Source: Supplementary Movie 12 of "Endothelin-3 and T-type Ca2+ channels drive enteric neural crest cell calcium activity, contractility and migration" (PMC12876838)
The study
The authors examine calcium activity in enteric neural crest cells (ENCCs), which colonise the embryonic mouse gut to form its nervous system, and test how signalling and channel drugs affect these cells.

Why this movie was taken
It is a 3D contractility assay. A midgut explant from an E11.5 mouse embryo expressing the calcium reporter GCaMP6f in neural crest cells was cultured for about a day in collagen gel with 10 ng/mL GDNF. Green: GCaMP in ENCCs that have left the explant, brighter when calcium rises; the explant lies to the left, out of view. Red: 0.2 µm fluorescent beads in the collagen, used as markers of gel deformation. Single panel; each frame is a maximum projection of a z-stack (x20, 2 µm steps), one per minute, 0 to 119 min on the printed clock. Scale bar 50 µm. Printed labels give the condition, from CONTROL at the start to BQ788 10 µM (blocker of the endothelin receptor EDNRB) at the end; the paper's matching sequence adds endothelin-3 (EDN3) at 1 then 10 nM in between.

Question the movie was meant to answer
Do the GCaMP signal, the cells and the surrounding beads change between conditions, and if so how and when?

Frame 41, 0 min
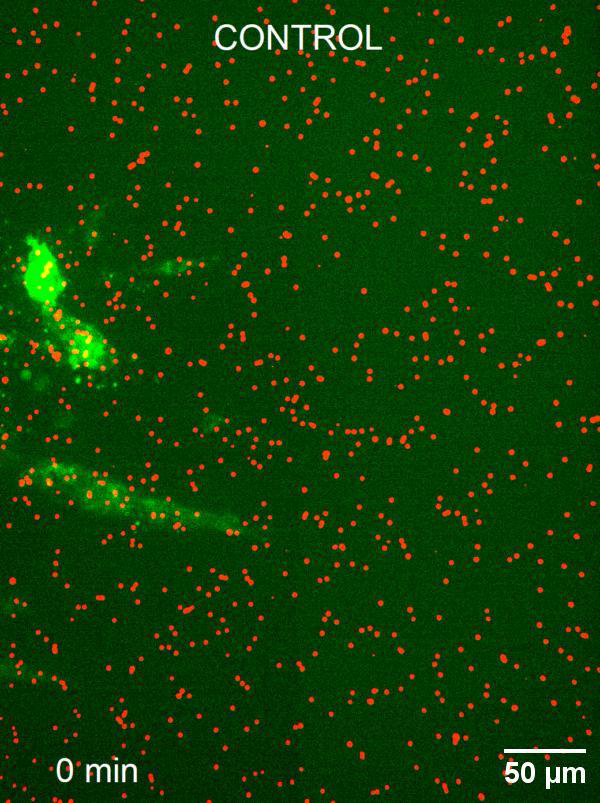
Enteric neural crest cells have left the gut explant and invaded collagen, where GDNF, acting through its receptor RET, is known to promote their migration. To crawl in 3D, such cells grip fibres through integrins and pull with actomyosin, so the beads can report traction: beads drawn toward a cell would mean the gel is being pulled, and beads moving back would mean relaxation. The experiment probes EDNRB, the receptor whose loss causes Hirschsprung-like absence of distal gut neurons. In other cells, EDN3 binding can act through Gq and IP3 to release stored calcium, which can activate myosin through calmodulin and myosin light chain kinase. EDN3 might therefore raise GCaMP and tighten the gel, and BQ788 should reverse any effect that needs continued receptor signalling.

In control, the cells nearest the explant are unevenly bright: one compact body is intense, its neighbour is moderate, and a dim strand, probably a cell with a long process or a short chain, reaches about 150 µm into the gel. The bright cell may have high calcium, or simply more reporter or thickness. Beads lie throughout the gel, including cell-free areas that can serve as a reference, but one frame cannot reveal existing tension.

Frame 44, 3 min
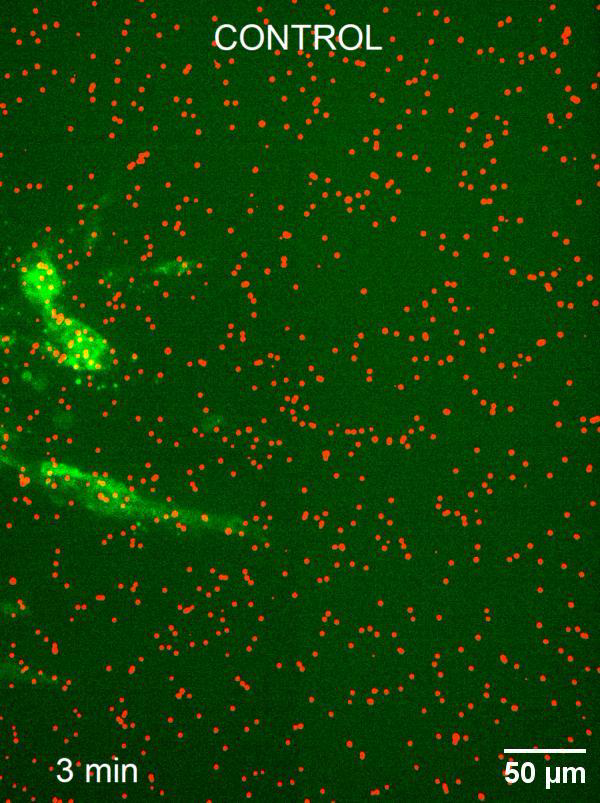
The crest cells are already producing calcium transients without added EDN3, each cell at its own time. The intensely bright cell near the explant falls to about its neighbour's level within the first minute and stays there, while the neighbour changes little. This corrects the earlier uncertainty: much of its brightness was high calcium, because reporter content or thickness would not drop so fast and bleaching would not single out one cell. Pumps returning calcium to the ER or out of the cell probably ended the rise. By 3 min the explant-side part of the long strand has brightened, perhaps the start of another transient in one cell of a chain. Brief one-frame brightenings elsewhere fit short transients, which one-minute sampling would often miss.

The beads, including those beside the cell that dimmed, hold their positions, so this calcium fall brought no visible gel relaxation. Any EDN3 effect must exceed this spontaneous activity.

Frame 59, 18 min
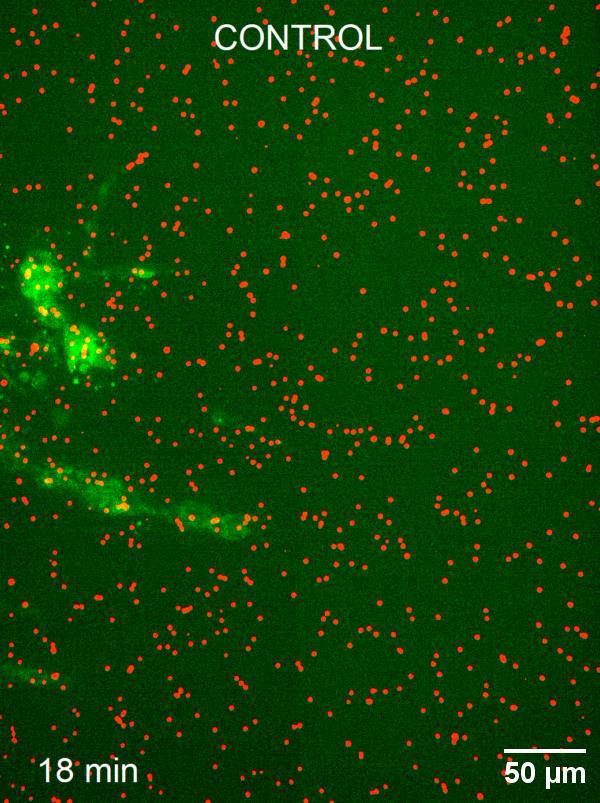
The crest cells keep signalling mostly one part at a time while they reshape, still without added EDN3. The explant-side part of the long strand, bright at 3 min, has faded by 6 min, when the next cell body along is brighter; that body dims, brightens again near 13 min and fades by 18 min. This separate timing supports a chain of cells rather than one long process, but with so few events it does not show a wave passing between them. An isolated cell also flares near 6 min and is dim again a minute later. At 9 min, however, the pair's lower cell, the small cell beside the pair, the explant-side chain and two strands farther along the explant edge brighten together for a single frame. Part of the outgrowth can therefore raise calcium at once without any drug.

The strand's outer part thickens into a distinct body without its tip advancing, probably as cytoplasm and nucleus move forward into a process. The lower cell of the pair rounds up, thinning its link to its partner, and the small cell beside them draws back about 20 µm toward the explant. Such remodelling needs actomyosin, yet beads near and far shift by only about 0.7 µm together, so any pulling is local and weak.

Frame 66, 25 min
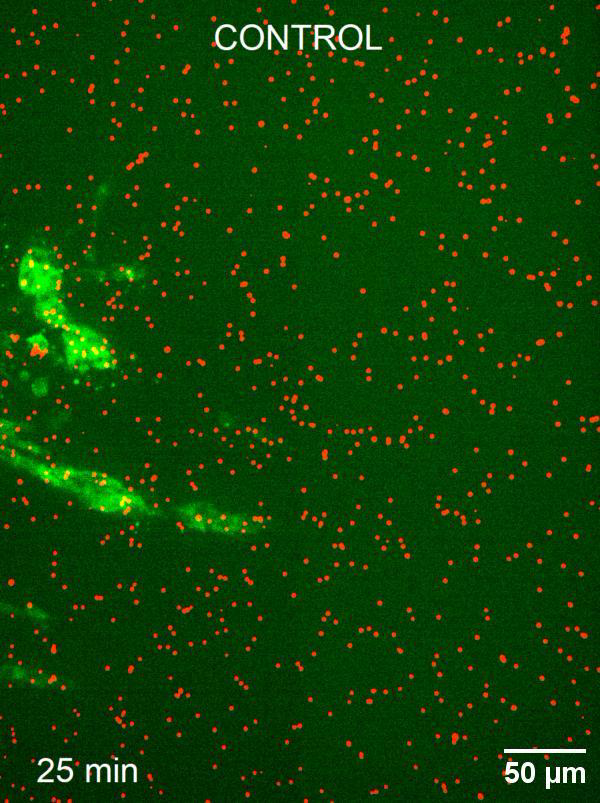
Several crest cells again raise calcium together, more widely than at 9 min because both cells of the pair now join in. Until 24 min the activity is mostly scattered: the front of the inner body in the chain flares at 19 min and is dim a minute later, the explant-side chain and a strand at the explant edge brighten modestly at 22 min, and a short process beside the isolated cell flashes at 24 min. Then, within one minute, GCaMP brightens in both cells of the pair and their link, a small cell beside them, the explant-side chain, and a faint strand farther along the explant edge. The chain's outer body changes much less and the isolated cell stays dim, arguing against a simple illumination change.

Such synchrony suggests a shared stimulus or signals passed between cells. EDN3 arriving just before the label changes is possible, but the frame still reads CONTROL and a smaller rise of this kind came at 9 min, so a spontaneous coordinated event is more likely; flow or touch during handling cannot be excluded. The beads have not visibly moved, so any contraction has yet to follow.

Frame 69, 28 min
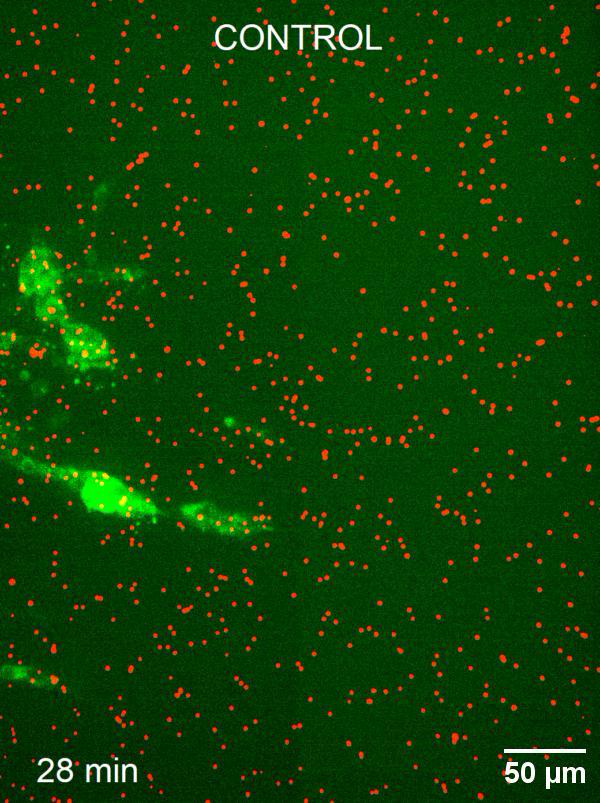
The shared calcium rise proves brief: by 26 min GCaMP has dropped in the pair, the small cell beside them, the chain and the strand farther along the explant edge, so the cells cleared the calcium within about a minute. This weakens the earlier suggestion of early EDN3 arrival, since a ligand left in the bath would more likely keep driving the cells, unless the receptor desensitised. A spontaneous coordinated event or a passing mechanical disturbance fits better.

After a quiet frame at 27 min, the chain's inner body fires its strongest transient so far at 28 min, probably from ER release, calcium entry or both. The signal is concentrated in the cell body and front, with less in the process toward the explant. The outer body, the rear of the isolated cell and a strand well along the explant edge brighten in the same frame. That strand lies about 100 µm from the chain, so a second partly shared event is plausible, though one-minute sampling cannot tell spread between cells from coincidence. Beads around the flaring cell stay in place, so even this large rise has not visibly pulled the gel yet.

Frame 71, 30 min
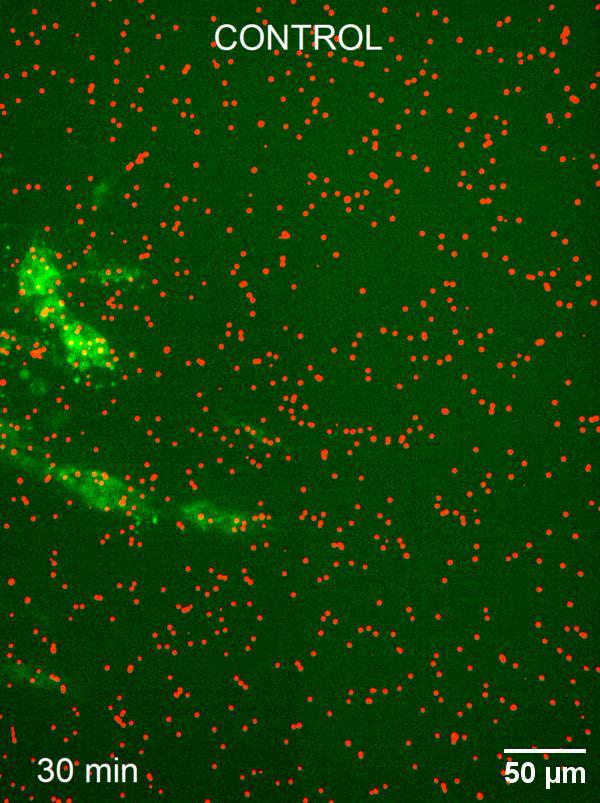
The crest cells return to low calcium after the strong transient, and no contraction follows it. By 29 min GCaMP in the chain's inner body has collapsed to a dim, even level, and it stays there at 30 min, so this rise too was cleared within about a minute. The outer body, the isolated cell and the strand farther along the explant edge dim in the same minute, while the pair holds steady or brightens slightly. That makes a shared event among the dimming cells a little more likely, though one-minute sampling still allows coincidence.

Beads around the inner body keep their places two minutes after the flare, and the gel has not visibly tightened in the five minutes since the shared rise. Probably such brief calcium pulses activate too little myosin, or the cell grips the gel too weakly, to deform it detectably; movement in depth would be hidden by the projection. This is the control baseline for EDN3.

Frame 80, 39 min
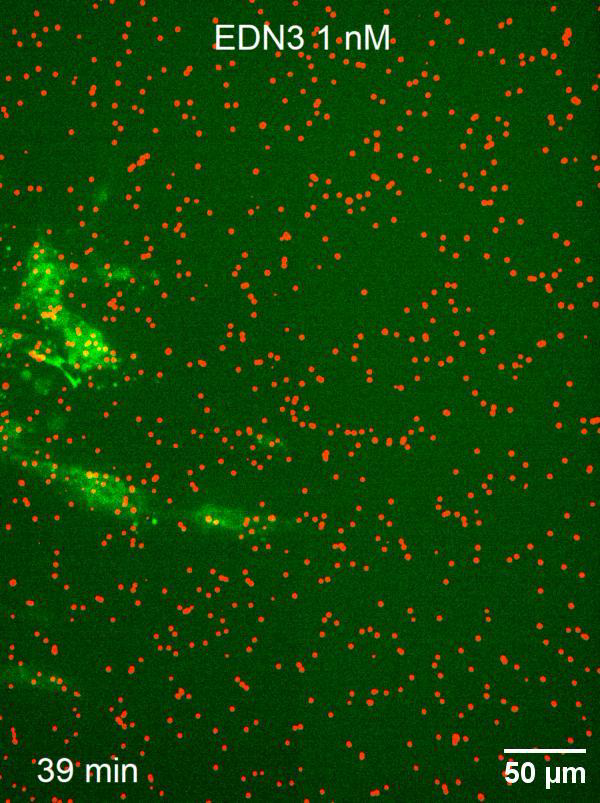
The crest cells show no collective calcium response in the first frame labelled EDN3 1 nM. Before it, in control, the explant-side chain, the edge strand and the isolated cell brighten together at 31 min, another brief partial event. The isolated cell then flares along its whole spindle-shaped body at 34 min and is dim by 35 min, so it can fire strong, brief transients without added EDN3. Its firing body now sits about 30 µm farther from the explant than at 6 min, with a thin tail reaching back, so it has probably hauled its nucleus forward along its own process. At 39 min a thin forked process beside the pair's lower cell, invisible a minute earlier, becomes bright, while the chain stays steady. EDN3 could have triggered this one process, but a spontaneous transient is equally plausible.

The chain's outer body creeps roughly 6 µm away from the explant, so migration continues slowly. The gel is quiet until 38 min. In the first EDN3 frame the whole bead field jumps by about 1 µm, equally near the cells and in cell-free gel, away from the explant and sideways. A jump so uniform fits disturbance as the drug was added, not contraction. Diffusion through collagen may delay EDN3's effect.

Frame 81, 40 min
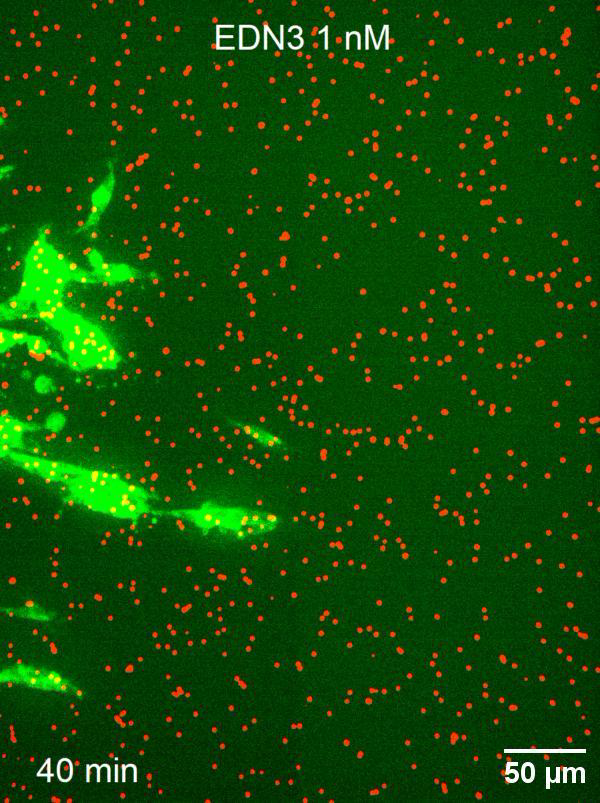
The crest cells now respond together, as expected if bath-applied EDN3 has reached EDNRB throughout the outgrowth. Within one minute GCaMP rises strongly in the pair, the small cells beside it, the whole chain, a spindle above the pair and several previously faint cells along the explant edge. Unlike the earlier partial rises, this one strongly recruits the chain's outer body and also lights the isolated cell, which has no visible contact with the others. That favours a diffusing ligand over cell-to-cell spread, probably through Gq, IP3 and ER release. Dim cells have become visible through calcium, not arrival or growth. Most cells reach the top of the display range, so their peaks cannot be ranked.

Contraction starts in the same minute. Beads near the cells and far from them move about 0.8–0.9 µm toward the explant, so much of this could be the gel settling back after the previous frame's jolt. But the two sides of the field also close in on its middle by about 0.6 µm, as much as in the whole control period, and a rigid shift cannot do that. Beads just ahead of the outer body move slightly more, up to about 1.7 µm. This fits calcium-activated myosin pulling on the gel, with the pull spread well beyond the visible cells.

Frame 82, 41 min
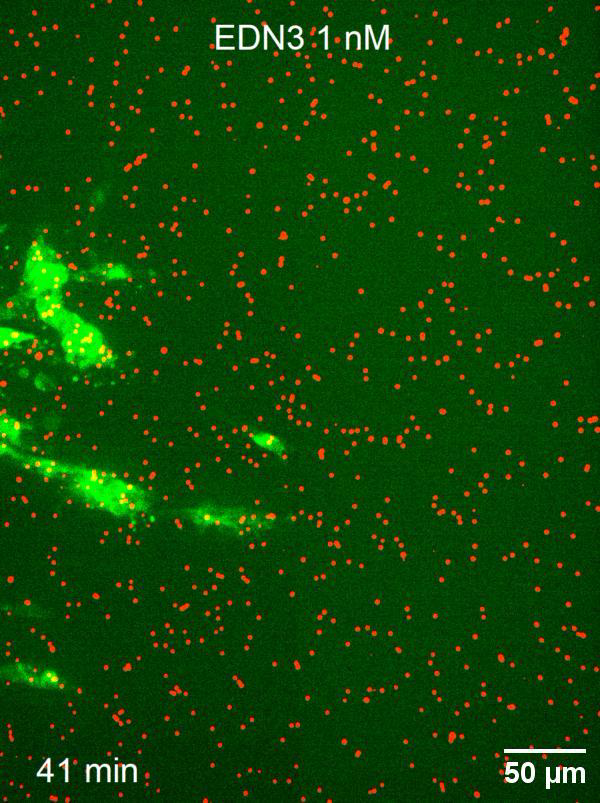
The crest cells begin to clear the EDN3-associated calcium rise, but unevenly. GCaMP falls most in the chain's outer body, the spindle above the pair, the small cells near the pair and the strands along the explant edge. The pair and the chain's inner body stay fairly bright, so decay is less uniform than after the shared rise at 25 min. Pumps are probably removing calcium as ER release wanes, with slower clearance or continued receptor drive in the brighter cells.

The isolated cell keeps a bright body while its explant-facing tail draws in, shortening it from roughly 35 to 25 µm. This looks like true contraction; apparent narrowing in the dimming cells could be partly lost signal.

The gel is now pulled at its fastest rate in this response: beads move another 1.1–1.2 µm toward the explant in one minute, nearly as much at the far edge as beside the cells, and the two sides of the field close in by a further 0.5 µm. Squeezing in one direction only is neither stage drift nor a focus change, so the collagen is probably being contracted, most likely by myosin. The even movement from near to far suggests that much of the force comes from cells or tissue beyond the visible outgrowth. It continues as calcium falls, so tension outlasts the peak.

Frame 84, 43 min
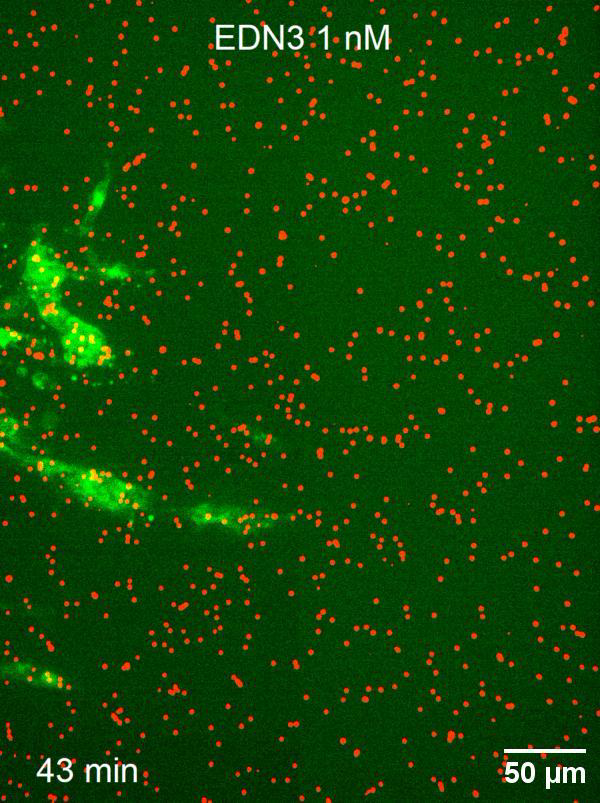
The crest cells are leaving the collective EDN3 response and returning to asynchronous signalling. GCaMP declines step by step at 42 and 43 min in the pair, the small cells beside it and the chain's inner body, slower than the one-minute collapse after the 25 min rise. That slower fall fits continued receptor drive against calcium pumping, with receptor desensitisation perhaps ending the response. The isolated cell, which stayed bright late, is almost invisible by 43 min, so its final length cannot be judged.

One cell now fires against this trend: the spindle above the pair, which lit up with the others at 40 min and was faint at 41 and 42 min, brightens again with both processes, roughly 45 µm long. It can therefore fire twice within three minutes, either through lasting EDNRB drive or in a spontaneous transient like those in control.

The gel goes on tightening, more slowly: beads move about 0.7 µm toward the explant over two minutes, near and far alike, and the sides of the field close in by another 0.4 µm. Nothing springs back as calcium falls, so tension is probably held by myosin that no longer needs a high calcium level.

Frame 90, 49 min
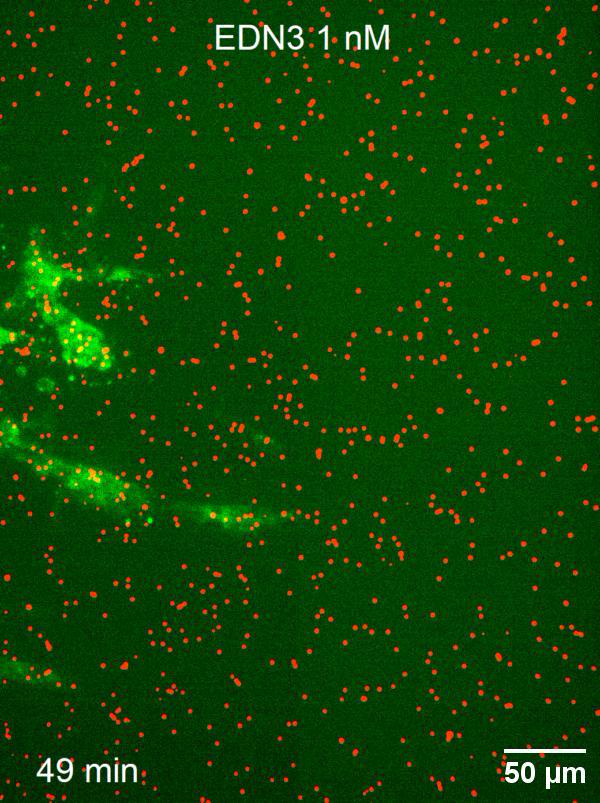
The crest cells settle back to near-baseline calcium while the label still reads EDN3 1 nM, and no second collective rise appears. If the ligand is still present, a response that fades suggests EDNRB desensitisation or internalisation, or partly emptied ER stores. Ligand loss is also possible.

The spindle above the pair dims within a minute, so its second firing was one brief transient. The chain's outer body stays bright at its explant-facing end until 44 min, then dims at 45 min. The inner body, the pair's upper cell and the strand farther along the explant edge fade more gradually, whereas the pair's lower cell stays comparatively bright, perhaps holding calcium higher or simply containing more reporter. The link within the pair looks thinner, though lower signal could contribute.

The gel keeps being drawn toward the explant, by about 1 µm over six minutes, and its two sides close in by another 0.4 µm. Distant gel takes part fully, as in the first minutes of the pull, so this looks like slow continuing contraction rather than drift. The lack of recoil while calcium returns to baseline shows that the tension does not follow the GCaMP signal.

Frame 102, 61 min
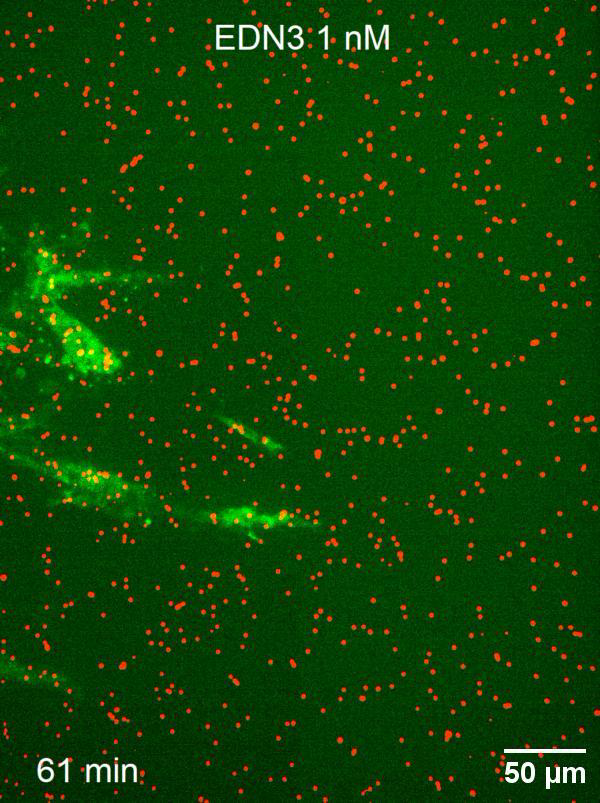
The crest cells signal locally and migrate slowly, still labelled 1 nM, with one more partly shared event. The isolated cell flashes briefly at 50 min. At 56 min both cells of the pair, the small cell strung out beside them and the chain's outer body brighten for a single frame, while the inner body and the edge strand do not. The outer body brightens again by 59 min and more by 61 min, when the isolated cell flares along its whole length without the pair. Events this brief and partial resemble those in control, so a fresh, field-wide EDNRB activation is unlikely; the cells can fire again after the response.

The isolated cell now spans about 40 µm, against roughly 25 µm at 41 min, so its earlier shortening, if real contraction, was reversible. The pair's lower cell tapers into a wedge, its front advancing about 5 µm, and the outer body shifts outward by roughly 10 µm with a new side process, so EDN3 has not stopped crawling.

The gel stays tight and creeps a little further: beads near and far move only about 0.8 µm toward the explant in twelve minutes, with the sides of the field closing in by about 0.6 µm. The pull is levelling off, and there is no recoil.

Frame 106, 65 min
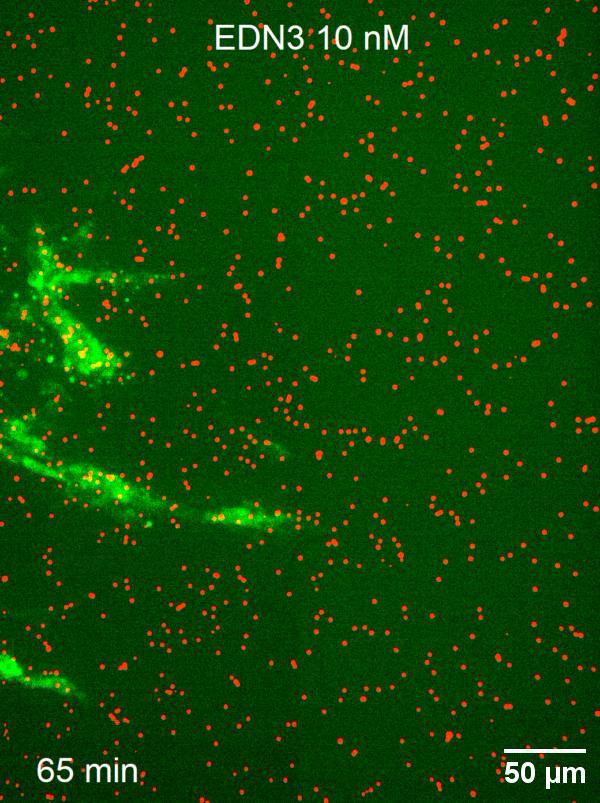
The crest cells are probably beginning a second shared response, in the first frame labelled EDN3 10 nM. Until then they fire singly: the isolated cell's flare collapses by 62 min as the outer body dims, the strand farther along the explant edge flashes at 63 min and is dim at 64 min, and the outer body's front flares at 64 min. At 65 min GCaMP rises together in the explant-side chain, a cell beside it, the inner body and that same strand, while the outer body's signal moves from its front to its middle.

EDN3 acting on EDNRB could explain this, implying that cells quiet under 1 nM had kept or regained responsiveness. Yet the pair brightens only slightly and the isolated cell stays dim, a pattern closer to the unexplained 25 min rise than to 40 min, so coincidence or handling remains possible.

Beads near and far shift together about 0.5–1 µm away from the explant, the reverse of a pull, which suggests gel or stage movement. No contraction is visible yet.

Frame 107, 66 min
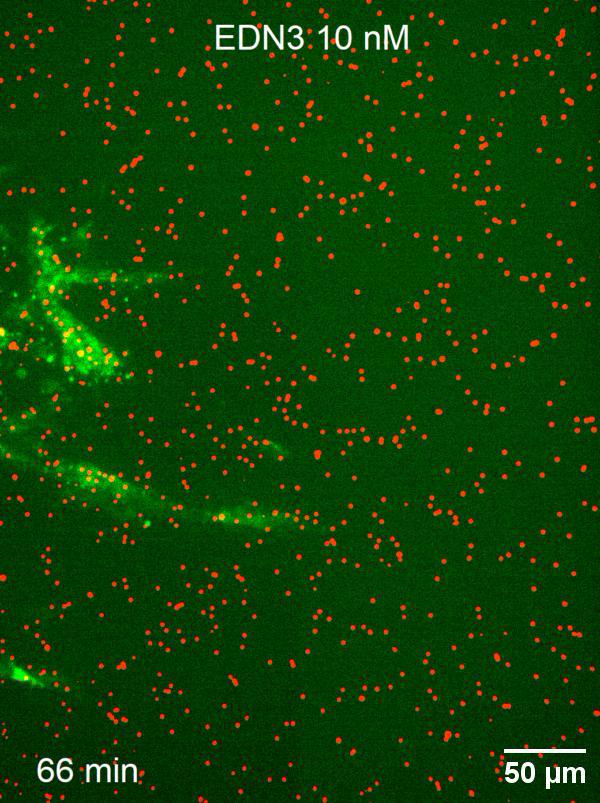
The crest cells have already cleared most of the calcium rise seen at 65 min, so it looks like a brief transient rather than the start of a sustained response. Within one minute GCaMP collapses in the explant-side chain and the cell beside it, and falls clearly in the inner and outer bodies, while the pair changes little and the isolated cell stays dim. After the 40 min rise several cells took minutes to decline, so this faster, partial event resembles the control rise at 25 min more closely. It may be coincidence or handling, or a weak EDN3 response from receptors still desensitised by the first dose.

The strand farther along the explant edge remains active, but its signal moves from the rear body to the base of its process, so calcium is probably now high in a different part of that strand, or in an adjoining cell.

Beads near and far shift together by about 0.85 µm back toward the explant, a little more than the previous minute's jolt away from it. The two sides of the field also close in by about 0.3 µm, after holding steady since 61 min. That small squeeze cannot come from stage movement, so contraction may be starting up again under 10 nM.

